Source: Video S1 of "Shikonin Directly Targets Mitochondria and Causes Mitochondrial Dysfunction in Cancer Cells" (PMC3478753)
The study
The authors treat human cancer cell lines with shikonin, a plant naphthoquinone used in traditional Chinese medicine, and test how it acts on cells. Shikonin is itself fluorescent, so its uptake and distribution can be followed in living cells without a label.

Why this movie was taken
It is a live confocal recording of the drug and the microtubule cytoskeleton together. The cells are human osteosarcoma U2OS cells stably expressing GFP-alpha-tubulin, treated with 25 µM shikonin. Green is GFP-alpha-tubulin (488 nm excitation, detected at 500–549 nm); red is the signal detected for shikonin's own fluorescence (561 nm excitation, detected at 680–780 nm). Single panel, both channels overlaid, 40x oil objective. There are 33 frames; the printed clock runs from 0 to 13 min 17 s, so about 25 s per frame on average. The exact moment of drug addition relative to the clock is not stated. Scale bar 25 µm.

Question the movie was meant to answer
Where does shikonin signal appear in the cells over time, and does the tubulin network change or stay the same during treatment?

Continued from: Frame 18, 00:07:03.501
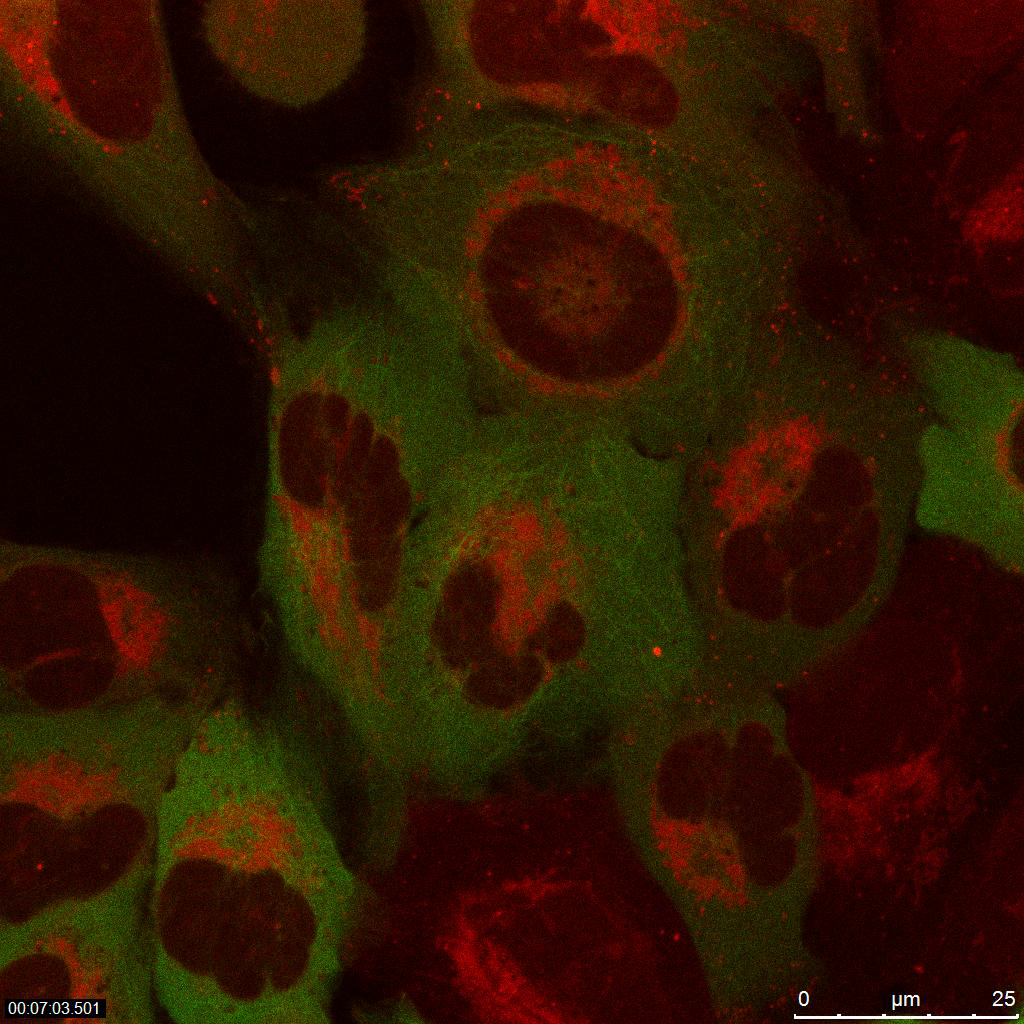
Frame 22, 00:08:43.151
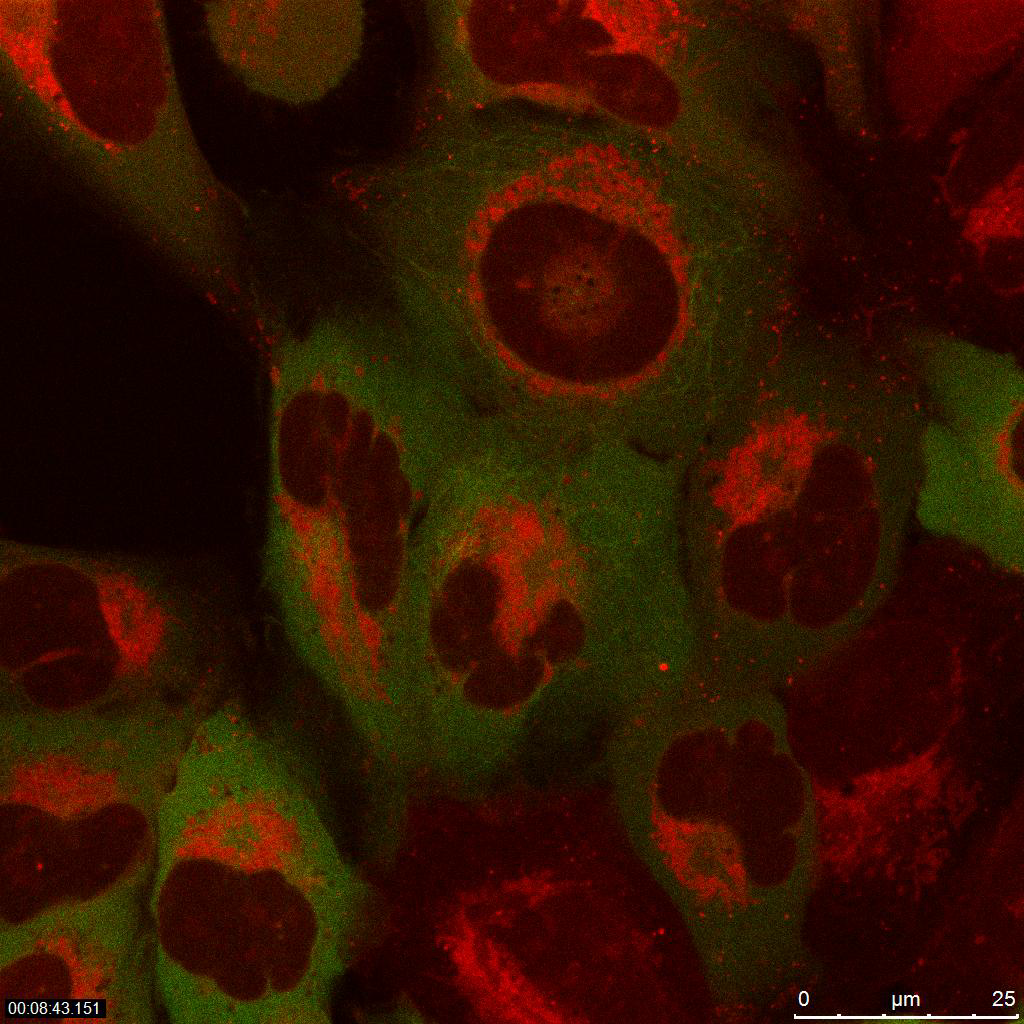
Shikonin loading levels off while part of the microtubule array stays standing. The juxtanuclear patches and the collar around the upper nucleus brighten until about 7:53, then add nothing in the last two scans, and nuclei and the rounded cell stop rising at the same time. Uptake has thus taken little more than three minutes, with nuclei near a third of the patch signal. In the GFP-negative cells, signal resolves into thin, partly branching threads toward the periphery, which favours mitochondria, or perhaps ER tubules, over purely vesicular storage.

Long filaments still curve past the right flank of the upper nucleus and out to that cell's margin, and the central bundle remains. The rays over the upper nucleus are almost gone, and the central cell's lamella is turning into even haze. The section is creeping higher, leaving a shrinking island of cytoplasm in a nuclear dent, so some of this fading is focal; because the rounded cell still keeps its GFP-tubulin signal, quenching explains little. Some polymer loss could be under way beneath the drift.

The bright punctum in the central cell creeps about 2 µm, then nearly stops, so intermittent motor transport remains plausible.

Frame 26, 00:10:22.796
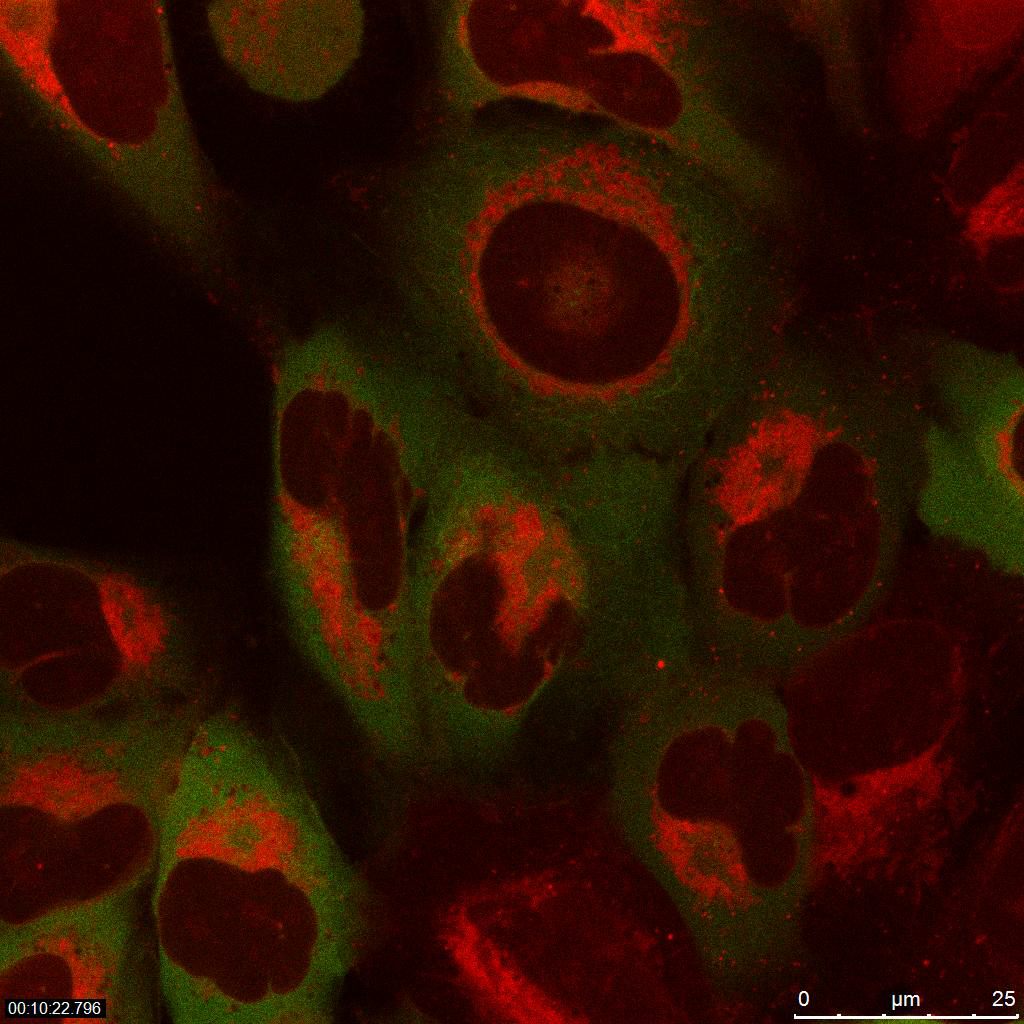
Shikonin has reached a plateau. The juxtanuclear patches change by only a few per cent over these 100 s, while nuclei, the rounded cell and the collar around the upper nucleus fall slightly, and nuclei remain near a third of the patches. Because entry has stopped without the contrast evening out, shikonin is probably near a balance between exchange and retention in cytoplasmic membranes.

Peripheral threads and puncta fade as the thin cell margins dim, and lobes of the central nucleus join in the section. This fits the focal plane creeping upward, away from the coverslip, rather than drug leaving the periphery. The dark slit lengthening between the upper and central cells could have the same cause, though slight retraction is possible.

Microtubules still curve below the upper nucleus and along the flank of the lower-left cell, so the network has not collapsed. They are fainter and the central lamella is now smooth haze, but the upward drift prevents a fair count. The bright punctum stays nearly still, perhaps docked or stalled; it alone cannot report transport failure.

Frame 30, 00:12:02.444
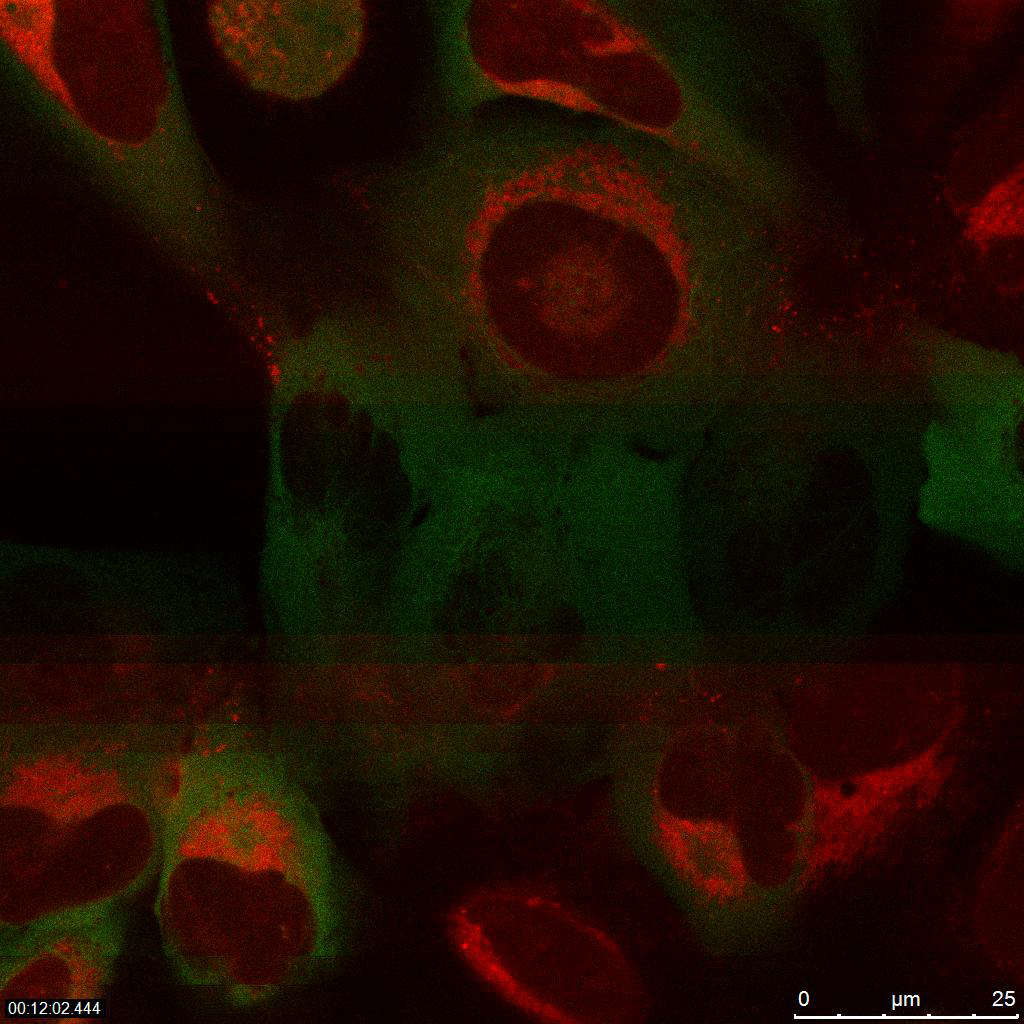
The cells still hold some assembled microtubules, and shikonin remains at its plateau in juxtanuclear membranes. Over the first two scans the patches and nuclei barely change. Focus and probably the detection settings then shift during scanning: the changes cut straight across cells and cell-free space alike, so the lost shikonin signal in the middle cells is not drug leaving, and their brightness cannot be compared.

The shift helps with the microtubules. In the middle cells the section now probably lies near the coverslip, where a few faint filaments again cross the lobed central and right-hand nuclei, so part of their earlier fading was focal. The central cell's lamella is back to its full width, however, and holds even haze where filaments once ran, so focus does not explain everything and some polymer has probably been lost. Lower cells look narrower because they are cut higher, which need not mean retraction.

A shikonin-bright ring about 5–7 µm across appears above the lower-left cell's juxtanuclear patch for one scan, when that region is cut high. A tubulin-rich ring stood in the same place at the 4:09 focus jump, so this is probably a lasting protrusion or rounded fragment on the cell's upper side that has since taken up drug, rather than a new bleb.

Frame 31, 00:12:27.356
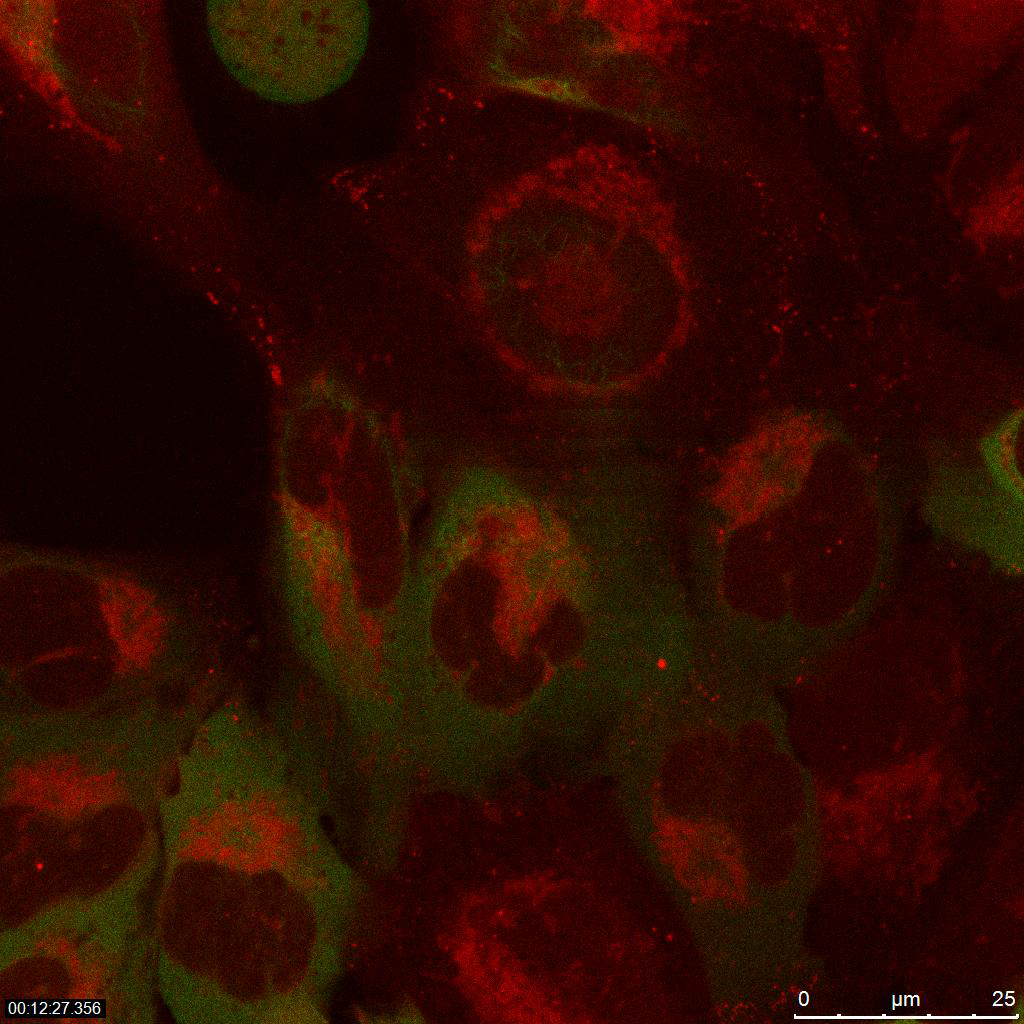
The cells have kept their shikonin: as the scan settles, the drug is back in the middle cells in the same compartment as before, packed into the clefts of the central nucleus and capping the right-hand nucleus, while nuclear interiors stay much dimmer. This confirms that the earlier blackout was optical, and fits retention in juxtanuclear membranes near a plateau. Several patches surround a tubulin-richer centre, perhaps the centrosomal region ringed by mitochondria, ER or Golgi.

The lower cells show broad margins again, so their narrowing was focal, not retraction. Fine, curving microtubules now cross the rim of the upper nucleus, and a bundle borders the topmost one, so polymer clearly persists under drug. The upper cell's lamella, however, shows puncta but almost no resolvable filaments. With GFP this faint and the focal plane altered, peripheral microtubule loss can be neither shown nor excluded.

The bright punctum in the central cell has not moved.

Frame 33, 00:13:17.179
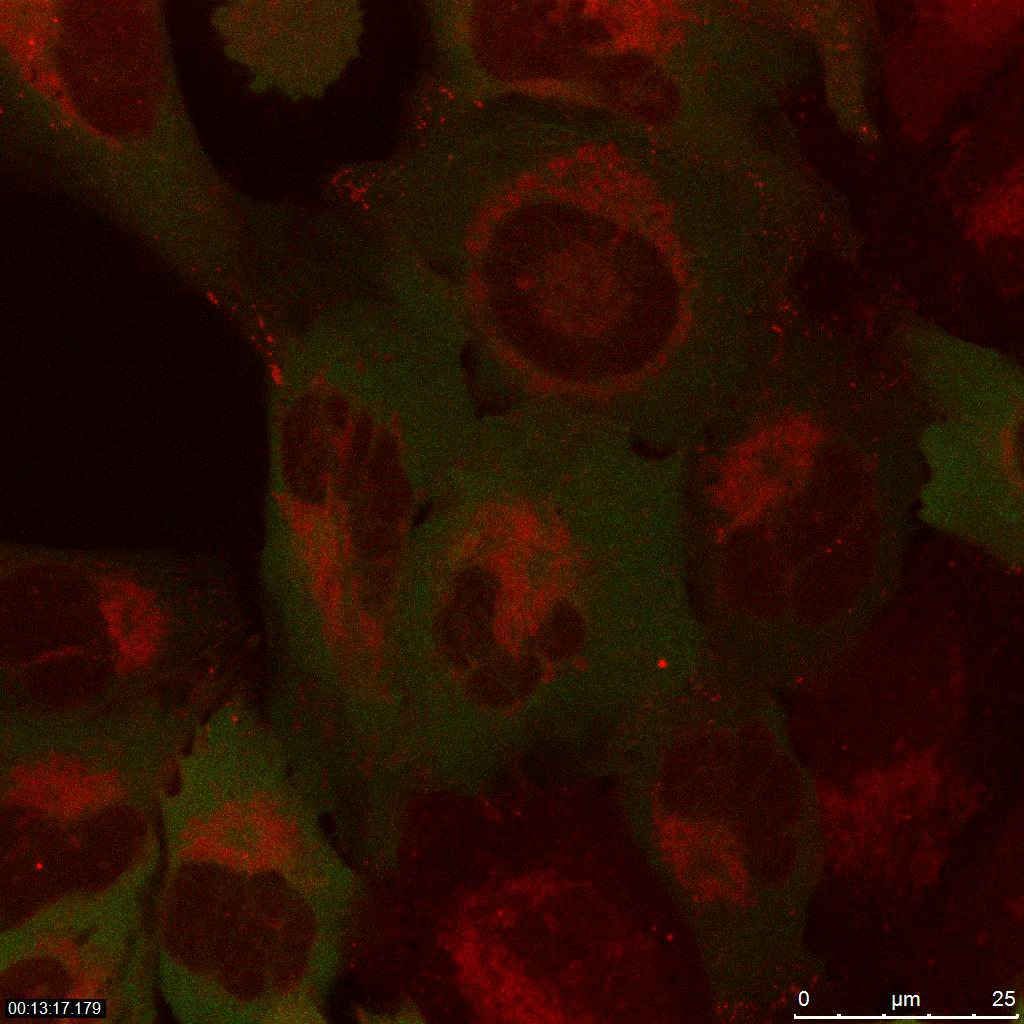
The cells end the recording still spread and loaded with shikonin, but most of the microtubules resolved at the start are gone from view. Diffuse tubulin again fills the upper cell's lamella out to its margin, so its earlier darkness was optical. The shikonin pattern barely moves as this happens, suggesting the two channels had sampled different depths.

The section is back close to the level seen around first drug entry, with the same lobes and lamellae in view, yet the aster over the upper nucleus does not return and the central and left-hand lamellae hold even haze. Only faint strands remain, over the central nucleus, along the upper cell's top margin and in the thin process beside the lower-left cell. Dimming and noise are not enough to explain this, because the early network would still be visible at the present signal and noise. Partial depolymerisation, with tubulin left as diffuse haze, is therefore the likeliest reading, although a small difference in depth remains and there is no untreated control.

The rounded cell's edge is scalloped in both last scans. Near the coverslip it had been smooth before drug, so blebbing is possible, although its higher levels were smooth moments ago and a slightly lower cut could contribute.

Shikonin stays in the juxtanuclear patches and collar, with nuclei dimmer and no redistribution. Its threads favour mitochondria, but only a mitochondrial marker could settle that.

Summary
These osteosarcoma cells hold their shape and arrange organelles around microtubules that radiate from centrosome-like foci. From 0:00 to 3:44, filaments reach the margins, rearrange around persistent foci and keep their contrast against the haze while the spread cells dim. The few early shikonin-channel puncta do not establish uptake.

The section jumps at 4:09, still without detectable drug. By 4:34, shikonin marks the cytoplasm beside nearly every nucleus, including in GFP-negative cells. Near-simultaneous loading fits passive entry of a lipophilic molecule, with addition probably shortly before. Granular, partly thread-like patches brighten until about 8 min and level off; nuclei settle near a third of their signal. Contrast persists at the plateau, so cytoplasmic membranes probably retain the drug, by partitioning or binding.

Filament contrast in the cytoplasm holds to 6:13. The upper aster then fades from about 7 to 9 min, partly as focus drifts upward. When the section returns near its early level, at 12:52–13:17, the aster and most lamellar filaments are missing and diffuse tubulin dominates. Most cells stay spread throughout.

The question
The movie answers the uptake part clearly at the cellular level. Shikonin is absent at 3:44, appears beside nuclei by 4:34, strengthens at 6:13 and is at plateau from about 8 min, with nuclei far dimmer. Without markers, the compartment remains unnamed; mitochondria or ER are candidates, and the same research field reports mitochondria as a direct target (PMC3703888).

The tubulin network probably changes: it does not collapse at once, but over several minutes of drug it loses distinct filaments to diffuse haze. At 13:17 the section is close to that of 4:34, and the early network would still be visible at the later signal and noise. Quenching is unlikely, since the rounded cell fills with drug for minutes without losing GFP-tubulin. In the companion recording of RPE-1 cells expressing GFP-EB3, growing-tip comets vanish within about a minute of shikonin appearing while total GFP holds, so arrested growth is a plausible route. Some strands survive, so loss is partial. Small depth differences and the lack of an untreated control limit the estimate of how much was lost.

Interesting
Many nuclei are deeply lobed before uptake, with clefts often converging on a microtubule focus. Microtubules or their motors may indent the envelope, or the lobes may be left from abnormal mitosis. The arrangement is clear, its cause uncertain. Stain lamin and centrosomes, then image untreated cells through nocodazole treatment and dynein inhibition.

Several shikonin patches encircle a paler or tubulin-richer centre, notably beside the right-hand lobed nucleus at 6:13 and 10:22. Drug-retaining organelles may be gathered around a centrosome. They stay gathered even as filaments fade, so either enough tracks remain or position is kept without them. I am moderately confident of the arrangement, less of the organelle. Co-image centrosome, mitochondrial, ER and Golgi markers, and ask whether dissipating mitochondrial potential changes retention.

At 12:52–13:17 the rounded cell and the bright cell at the right edge have scalloped margins, and dark gaps border the lower-left cell. This could be early blebbing or loss of adhesion; in other work shikonin kills osteosarcoma cells, including U2OS, largely by necroptosis, over hours (PMC4028842). The rounded cell was smooth near the coverslip before drug, but its higher levels were still smooth at 12:27, so confidence is low to moderate. Longer z-stacks with membrane and viability dyes, with and without necrostatin-1, would test it.

